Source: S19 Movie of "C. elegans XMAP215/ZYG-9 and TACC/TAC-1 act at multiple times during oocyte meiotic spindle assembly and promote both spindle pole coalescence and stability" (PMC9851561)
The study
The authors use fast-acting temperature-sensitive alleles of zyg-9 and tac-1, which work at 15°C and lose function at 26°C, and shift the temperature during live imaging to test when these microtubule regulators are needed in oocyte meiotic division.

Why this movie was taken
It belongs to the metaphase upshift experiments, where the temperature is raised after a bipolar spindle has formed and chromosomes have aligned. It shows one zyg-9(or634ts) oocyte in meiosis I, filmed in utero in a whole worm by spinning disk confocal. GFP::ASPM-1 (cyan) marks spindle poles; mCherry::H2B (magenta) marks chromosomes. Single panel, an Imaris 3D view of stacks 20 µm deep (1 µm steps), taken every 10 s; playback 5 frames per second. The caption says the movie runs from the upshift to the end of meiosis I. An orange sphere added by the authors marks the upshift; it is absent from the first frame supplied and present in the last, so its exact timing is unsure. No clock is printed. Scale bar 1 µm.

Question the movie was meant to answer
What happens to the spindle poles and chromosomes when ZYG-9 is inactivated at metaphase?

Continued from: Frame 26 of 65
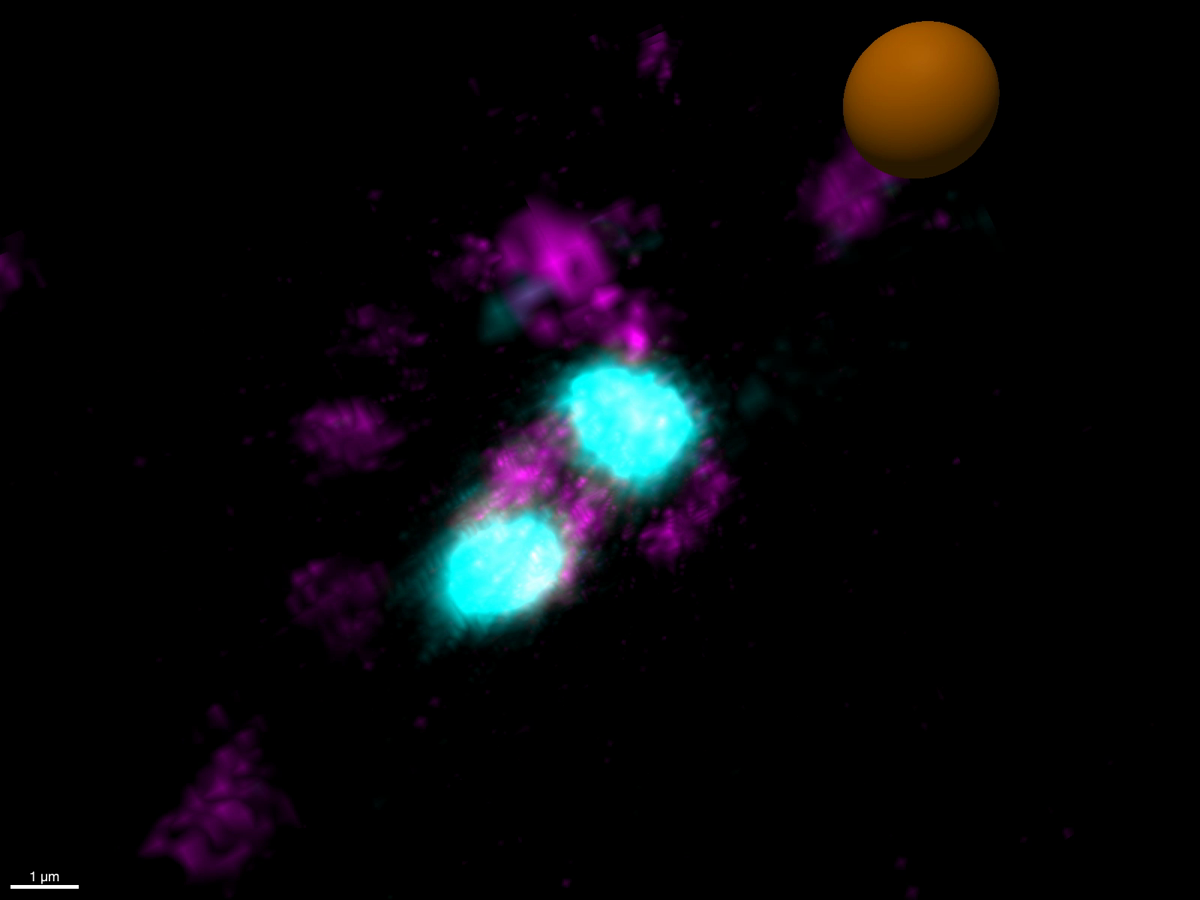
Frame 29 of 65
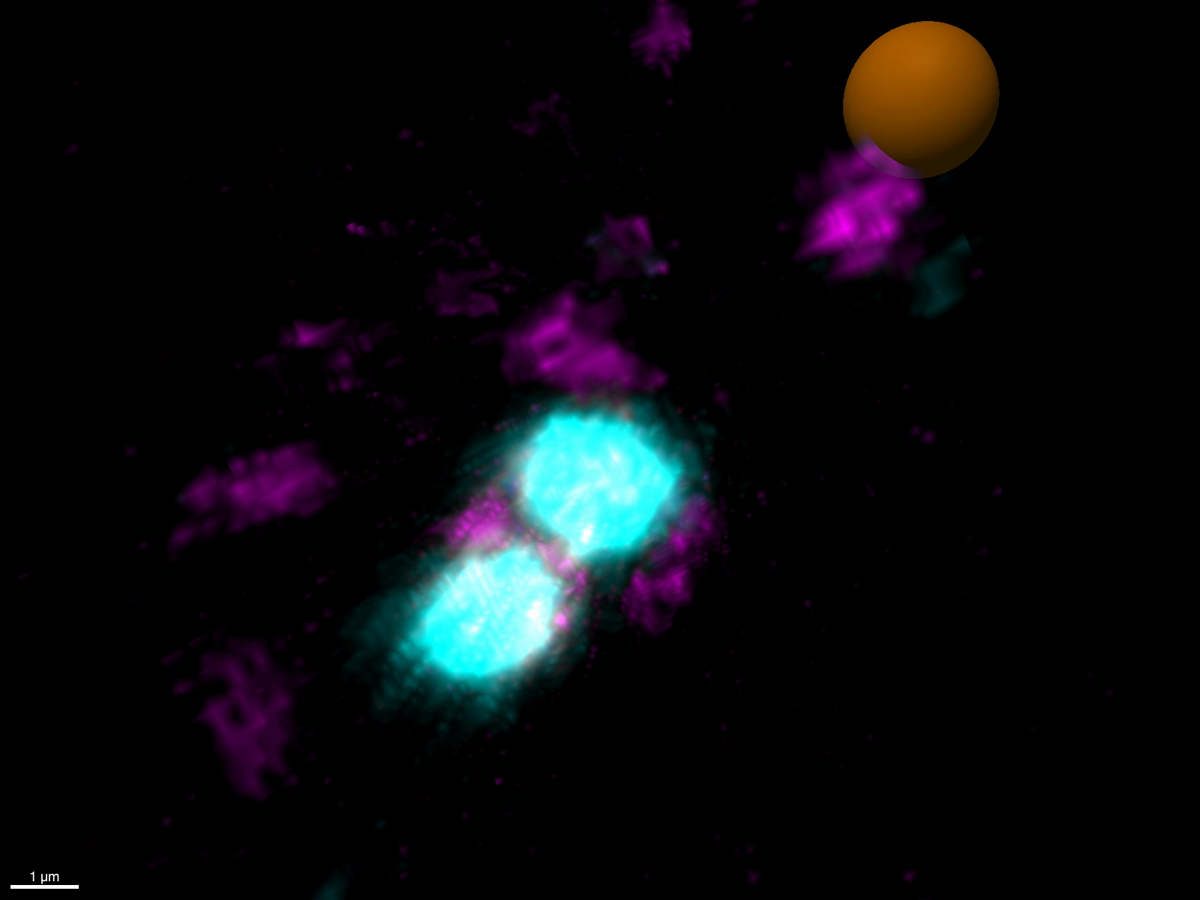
The oocyte's two poles have drawn almost into contact, leaving the chromosomes little visible space between them. Centre-to-centre separation drops from about 2.8 to 2.4 µm in the first 10 s and then holds, while both poles broaden, so growth of the ASPM-1 masses closes much of the remaining gap. Some brightening may be refocusing. In other *C. elegans* oocytes the spindle shortens and rotates before anaphase [PMC8963883], and either could explain this compact view; a tilted spindle would also overlap its poles in depth.

The chromosomes are not shrinking with the gap. H2B fills a continuous mass that spans both poles and is increasingly overlapped by ASPM-1, so only a patch beside the gap and a thin strand across it lie free of pole signal. Chromosomes may be sinking into the poles as the spindle shortens, or the poles may lie in front of or behind them. No homolog sets are visibly separating, and the outlying lobes remain beside the larger pole.

The H2B cluster touching the larger pole's outer side pulls clear within 10 s, then shifts back close in a different shape. This strengthens the neighboring-nucleus reading over a chromosome bound to that pole. The faint ASPM-1-channel patches come and go, so they are not lasting foci.

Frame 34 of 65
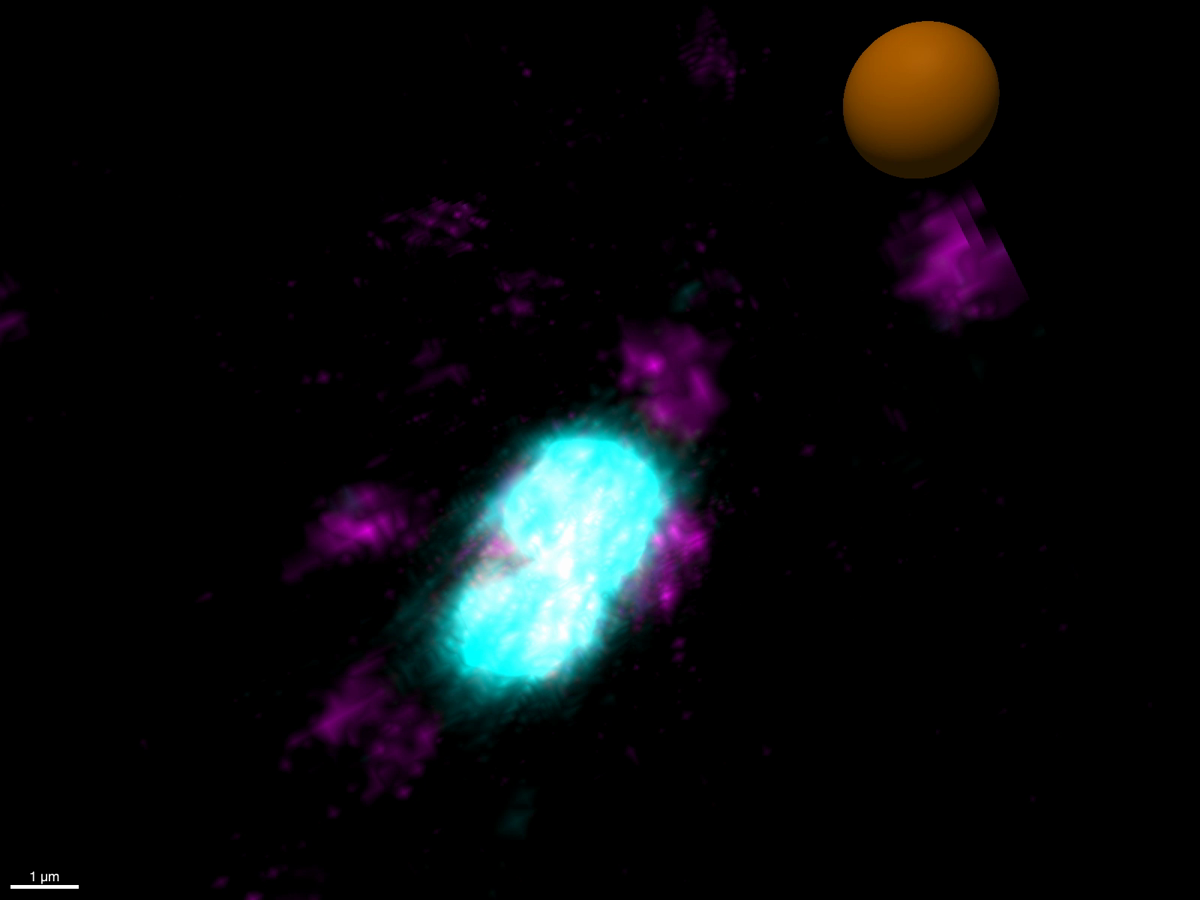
The oocyte's two poles are merging into one two-lobed ASPM-1 mass, about five and a half minutes into the movie. For 20 s they only abut, a little over 2 µm apart. ASPM-1 then bridges one side of the boundary, and over the next 20 s the bridge thickens as the lobe centers close to about 1.8 µm. Minus-end clustering could be fusing the poles, which would be collapse of bipolarity. Normal *C. elegans* spindles also shorten and broaden into anaphase, so this may partly be that transition.

Projection remains a serious alternative: several neighboring nuclei shift roughly 1.5–2 µm the same way while the spindle hardly moves, as a rolling worm might produce, and a tilted spindle would superimpose its poles.

The chromosomes remain a single H2B mass that now overlaps nearly the whole ASPM-1 figure, crossing the junction and both lobes; only a trace in the notch lies free of ASPM-1. They may be embedded among pole microtubules or stacked above or below them. The outlying lobes stay alongside the larger pole and begin to abut the main mass. The H2B cluster outside that pole slides around its edge with other nuclei, again favoring a neighboring nucleus. No homolog separation is visible.

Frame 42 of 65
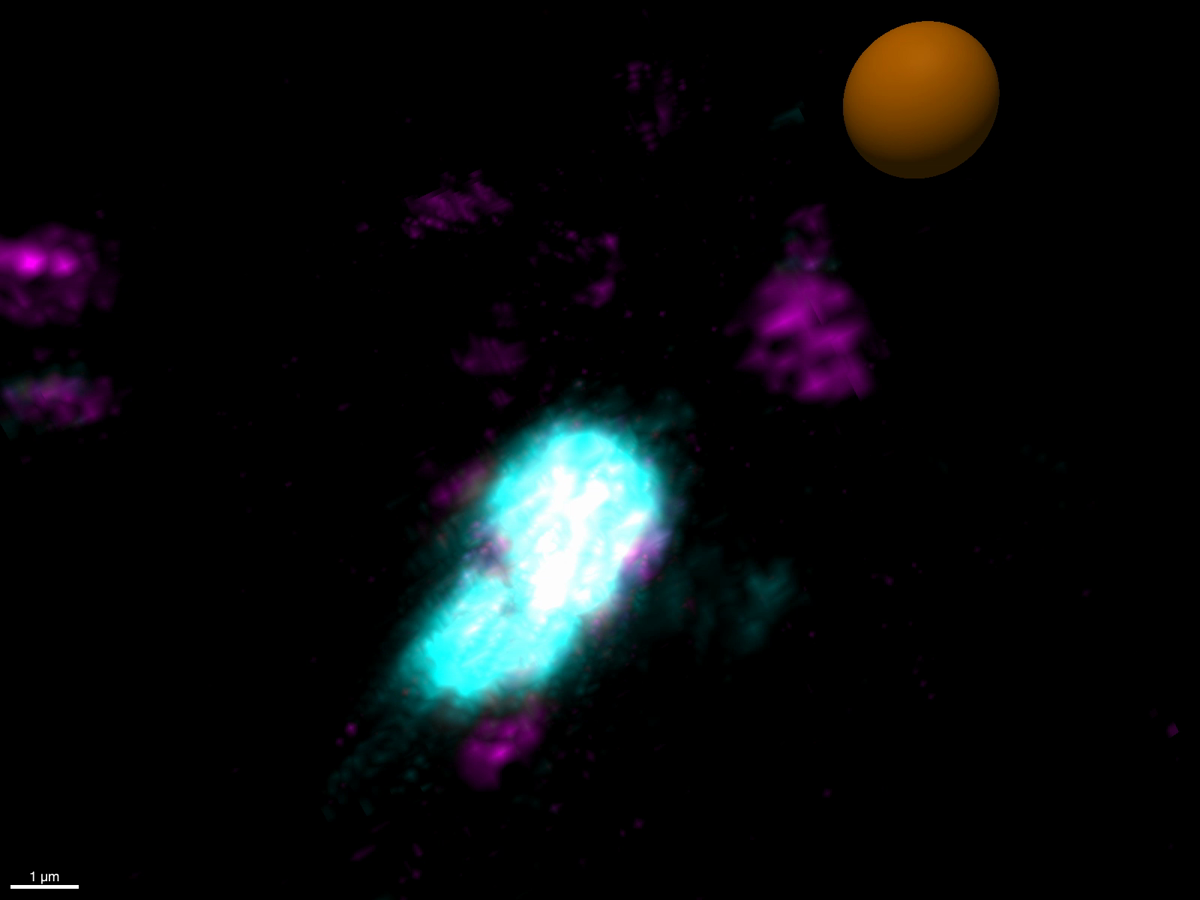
The oocyte has not completed the pole merger that seemed under way. The notch between the ASPM-1 lobes nearly fills, then reopens within 10–20 s as neighboring nuclei slide past the spindle. By nearly seven minutes the lobe centers are just over 2 µm apart and the smaller lobe is longer and tapered. The return of two lobes suggests that tilt or roll produced some of the apparent fusion, so collapse of bipolarity is less certain. The slight lengthening is too small to call anaphase elongation.

The chromosomes stay in one continuous H2B mass beneath the ASPM-1, but their distribution becomes uneven: by the end H2B is brightest at the junction and in the larger lobe and dimmer toward the smaller one. The outlying lobes first narrow to a rim and then run into the main mass against the larger pole, through recapture or rotation behind it.

Two H2B bodies reach the spindle with the sliding nuclei, one beyond the smaller pole and one against the side of the larger pole opposite the former outlying lobes. Both are probably neighboring nuclei, not segregated homologs or a stray bivalent. A faint ASPM-1 patch appears beside the spindle in the last 20 s, possibly a new minus-end cluster.

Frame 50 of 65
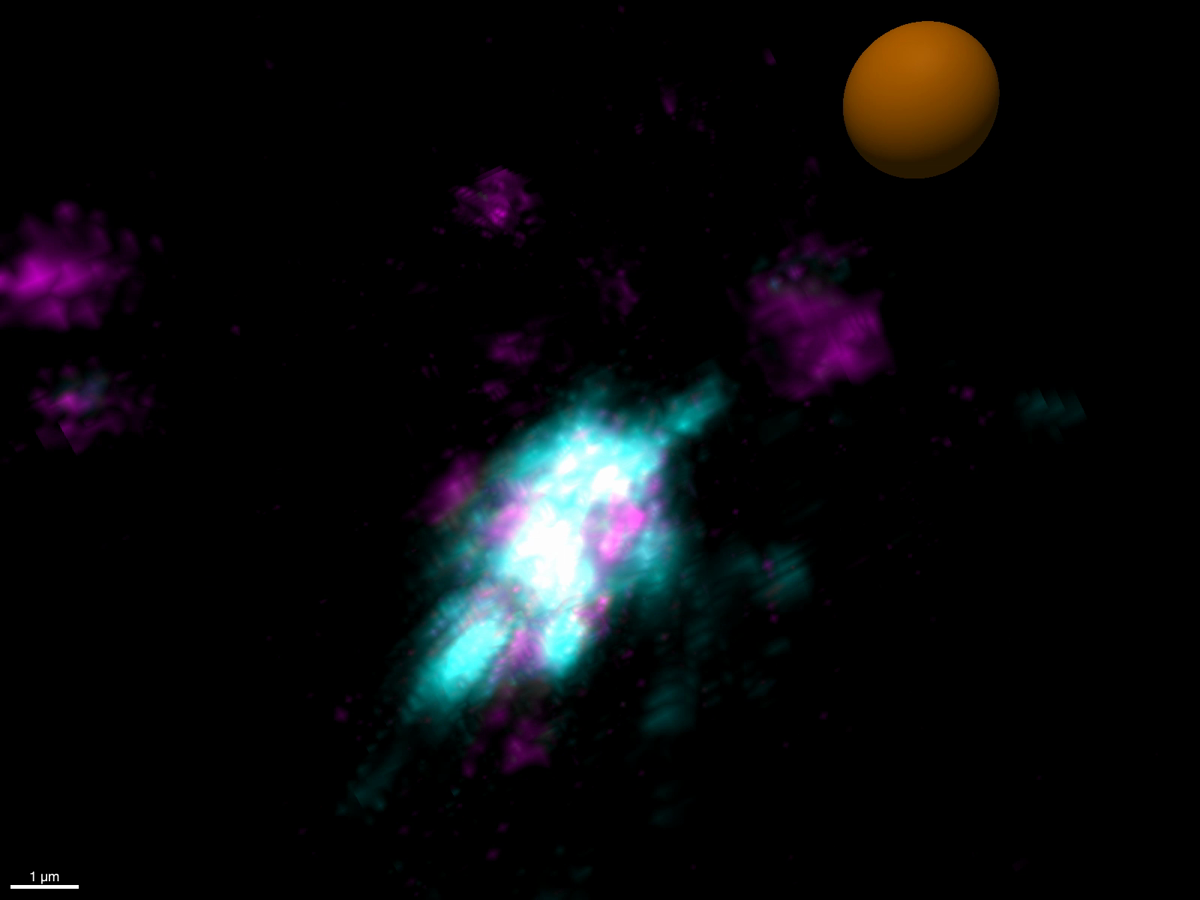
The oocyte's spindle poles are loosening over these 80 s, and the larger mass of ASPM-1 is becoming patchy rather than completing a merger. The smaller pole acquires a cleft after about 30 s, and by just over eight minutes it has opened into two separate tips. A faint extension from the larger pole thickens into a distinct spur. Minus-end bundles are probably losing their crosslinks and splaying apart. ZYG-9 loss could cause this, but normal *C. elegans* poles also broaden and fade at anaphase [PMC7328010].

As ASPM-1 thins, chromosomes show through at the larger pole's flanks and in the cleft. These are not separate lobes moving apart: H2B is one continuous mass, brightest beneath the remaining ASPM-1 core and dimmer toward the smaller pole, with the same stepped shape throughout. Homologs have therefore not visibly separated, though early anaphase hidden in depth is possible.

The faint ASPM-1 patch beside the spindle persists and others join it, perhaps stray minus-end clusters. The H2B bodies beside the larger pole and beyond the smaller one shift independently of the chromosome mass, supporting neighboring nuclei.

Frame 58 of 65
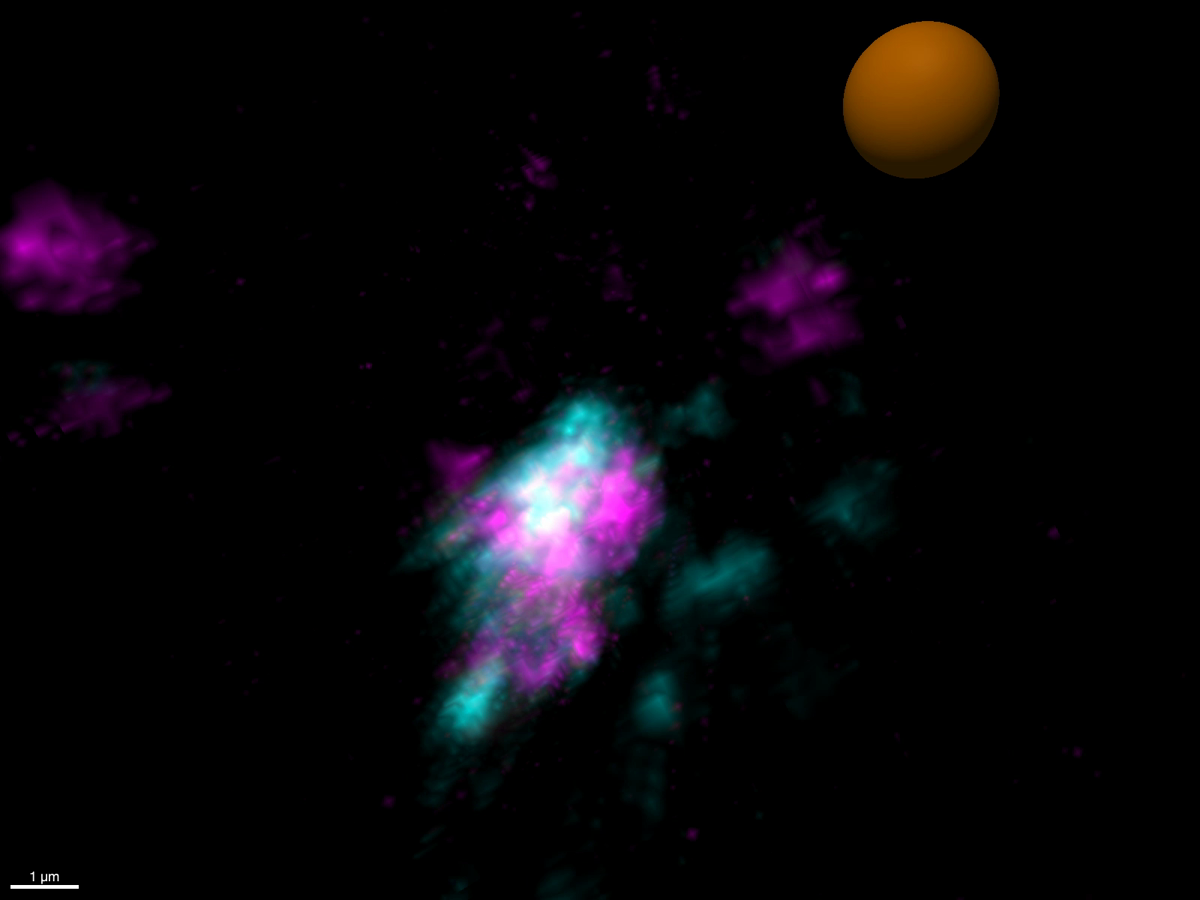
The spindle poles are losing ASPM-1, and the chromosomes may be approaching a poorly resolved anaphase at about nine and a half minutes. ASPM-1 at the spindle falls by nearly half over these 80 s, and one of the smaller pole's two tips fades within about 50 s, exposing H2B. Stray ASPM-1 patches beside the spindle brighten over the same period, so bleaching or defocus alone is unlikely. Minus-end bundles are probably dispersing, as poles do at anaphase in other *C. elegans* oocytes, with ZYG-9 loss perhaps favoring stray clusters. The larger pole's spur also thins and becomes a detached patch.

H2B can now be seen as a broad, bright mass nearer the larger pole and a dimmer one toward the remaining tip, their centers about 1.5 µm apart along the axis. This could be the start of homolog separation, but the spacing does not grow during the interval, H2B still joins the two parts, and the same bright-to-dim step already existed beneath the ASPM-1. Fading poles have therefore mostly uncovered the arrangement rather than shown it forming. The small, dim H2B lobe beside the larger pole is probably the neighboring nucleus that slid in earlier, not an unincorporated chromosome.

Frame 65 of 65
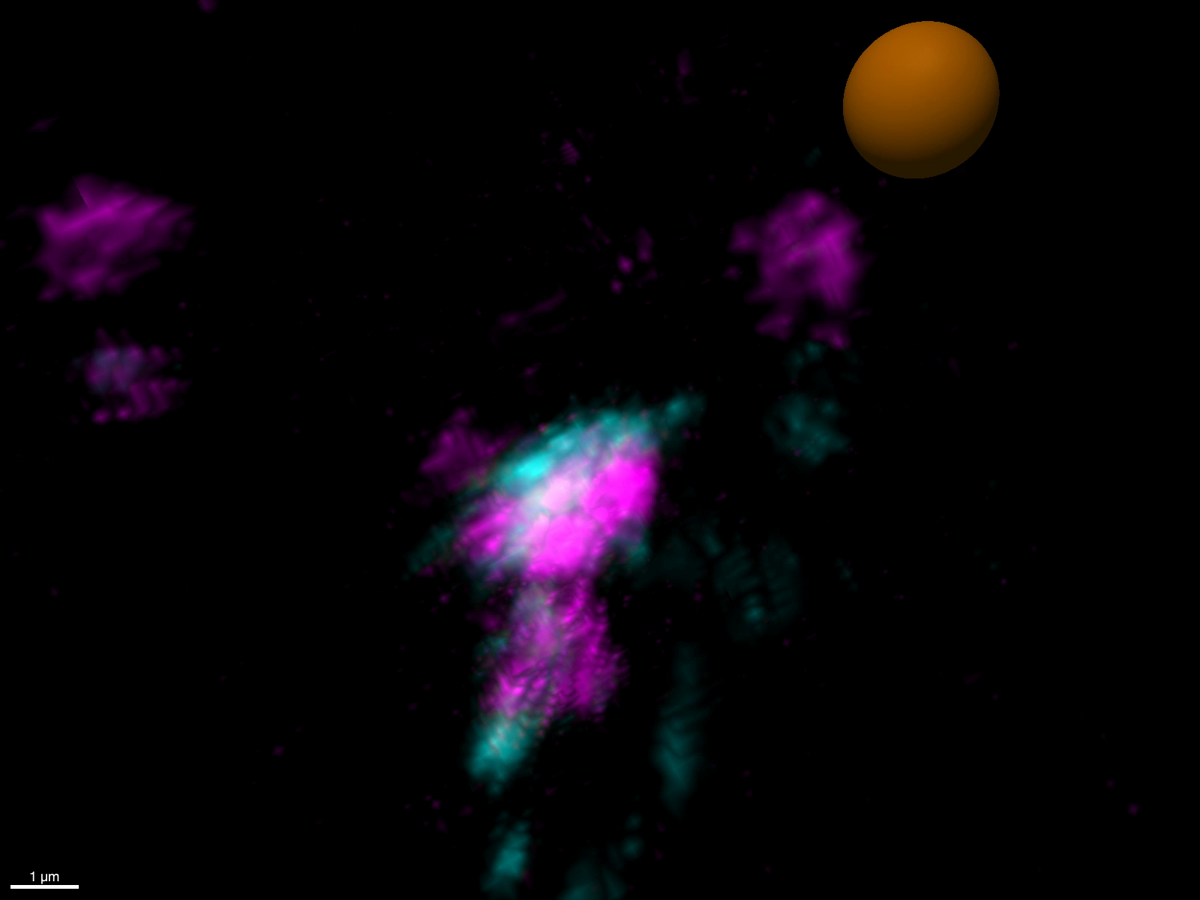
The oocyte is most likely in anaphase I. H2B narrows to a neck within about 20–30 s, and a partial gap then opens between two sets, deepest at 50–60 s. Their centers move from about 1.4 to 2.1 µm apart, most of it within roughly 30 s, which turns the earlier tentative reading into visible separation. It remains incomplete: even at its deepest the gap keeps about 40% of the smaller set's H2B signal, and it partly refills in the last frame, possibly from lagging chromatin or overlap in depth. In normal oocytes a spacing of about 2.5 µm marks the switch from anaphase A to anaphase B [PMC5684144], so this oocyte is still early in segregation.

ASPM-1 withdraws from among the larger set's chromosomes into a cap on its outer side, while the smaller set keeps a single tip. Two opposed pole remnants therefore still flank the segregating sets after upshift. One set holds about 70% of the H2B signal, suggesting unequal division if depth is not responsible. The dim body beside the larger set stays put and is probably a neighboring nucleus.

Most stray ASPM-1 patches fade, as expected if the microtubules holding them disassemble. One appears beyond the remaining tip, at times with H2B spots, so it may belong to another nucleus. No polar body is visible by the end, at about 10 min 40 s. In this oocyte, late ZYG-9 loss probably destabilizes poles without abolishing bipolarity, although the seed of the third pole predated upshift.

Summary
Without centrosomes, the *C. elegans* oocyte builds a meiosis I spindle by clustering microtubule minus ends, marked by ASPM-1, into two poles around the chromosomes. This oocyte begins bipolar, with a faint extra ASPM-1 patch already present before the upshift marker appears at about 10 s. The patch grows into a third pole by 70–90 s, and the chromosomes loosen into lobes. By 140–160 s the third focus has probably fused with one main pole, and by about 230 s a patch among the chromosomes has joined the other. The two poles then draw almost into contact by 280 s, while the chromosomes become overlapped by ASPM-1 as one continuous mass. An apparent pole merger near 330 s partly reverses, so tilt probably contributed. From about 410 to 490 s the poles become patchy and splay, then ASPM-1 fades. The chromosomes keep a bright part and a dim part about 1.5 µm apart until about 590 s, then move to about 2.1 µm apart by 620–640 s, most likely anaphase I. Visible H2B still bridges the sets, and no polar body is seen.

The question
The movie answers it partly. After upshift at metaphase, the poles are unstable but bipolarity is not lost for good: a third focus matures (frames 8–10), is probably absorbed (frames 14–17), and two poles remain (frames 24–29) before splaying (frame 50). The chromosomes lose compact alignment, with two lobes outside the spindle (frames 17–34) that later run into the main mass, yet most appear to segregate into two sets (frames 60–65). This fits a role for ZYG-9 in restricting and stabilizing poles after bipolarity is established, as does other work in which rapid ZYG-9 removal from metaphase-arrested spindles made poles split and fragment [PMC9757581]. Cause is not proven: the extra patch precedes the marker (frame 1), there is no unshifted or wild-type control here, late pole fading also occurs in normal anaphase [PMC7328010], and worm movement and tilt blur distances and fusion.

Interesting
1. Extra foci coalesce with existing poles after upshift (frames 14–24). This is unexpected, because ZYG-9 is needed for early foci to coalesce during spindle assembly [PMC7328010]; once two strong poles exist, clustering by motors and crosslinkers may need little of it. Moderate confidence, since residual activity and overlap in depth remain possible. Test by reducing dynein or ASPM-1 during upshift and tracking foci in 3D with labeled tubulin.

2. The poles enlarge and nearly touch before anaphase (frames 26–34), with chromosomes overlapping both. In another *zyg-9* oocyte of this study upshifted at metaphase, the poles also closed more than twofold just before homologs separated, so real shortening probably contributes here. Whether it is exaggerated when microtubule growth is impaired is unknown. Low confidence, because of tilt. Test with true 3D pole distances, registered to worm movement, in wild-type and mutant oocytes shifted identically.

3. Two H2B lobes stay outside the spindle from about 160 to 330 s (frames 17–34), and the final sets look unequal, with about 70% of the H2B signal in one (frame 65). Weak attachment could let bivalents rejoin late and segregate wrongly, producing aneuploidy. Low to moderate confidence, because the lobes cannot be followed once they join the mass and depth affects brightness; the dim body beside the larger set at the end is probably a neighboring nucleus. Test by tracking individual chromosomes with kinetochore markers and counting them in the polar body and egg.

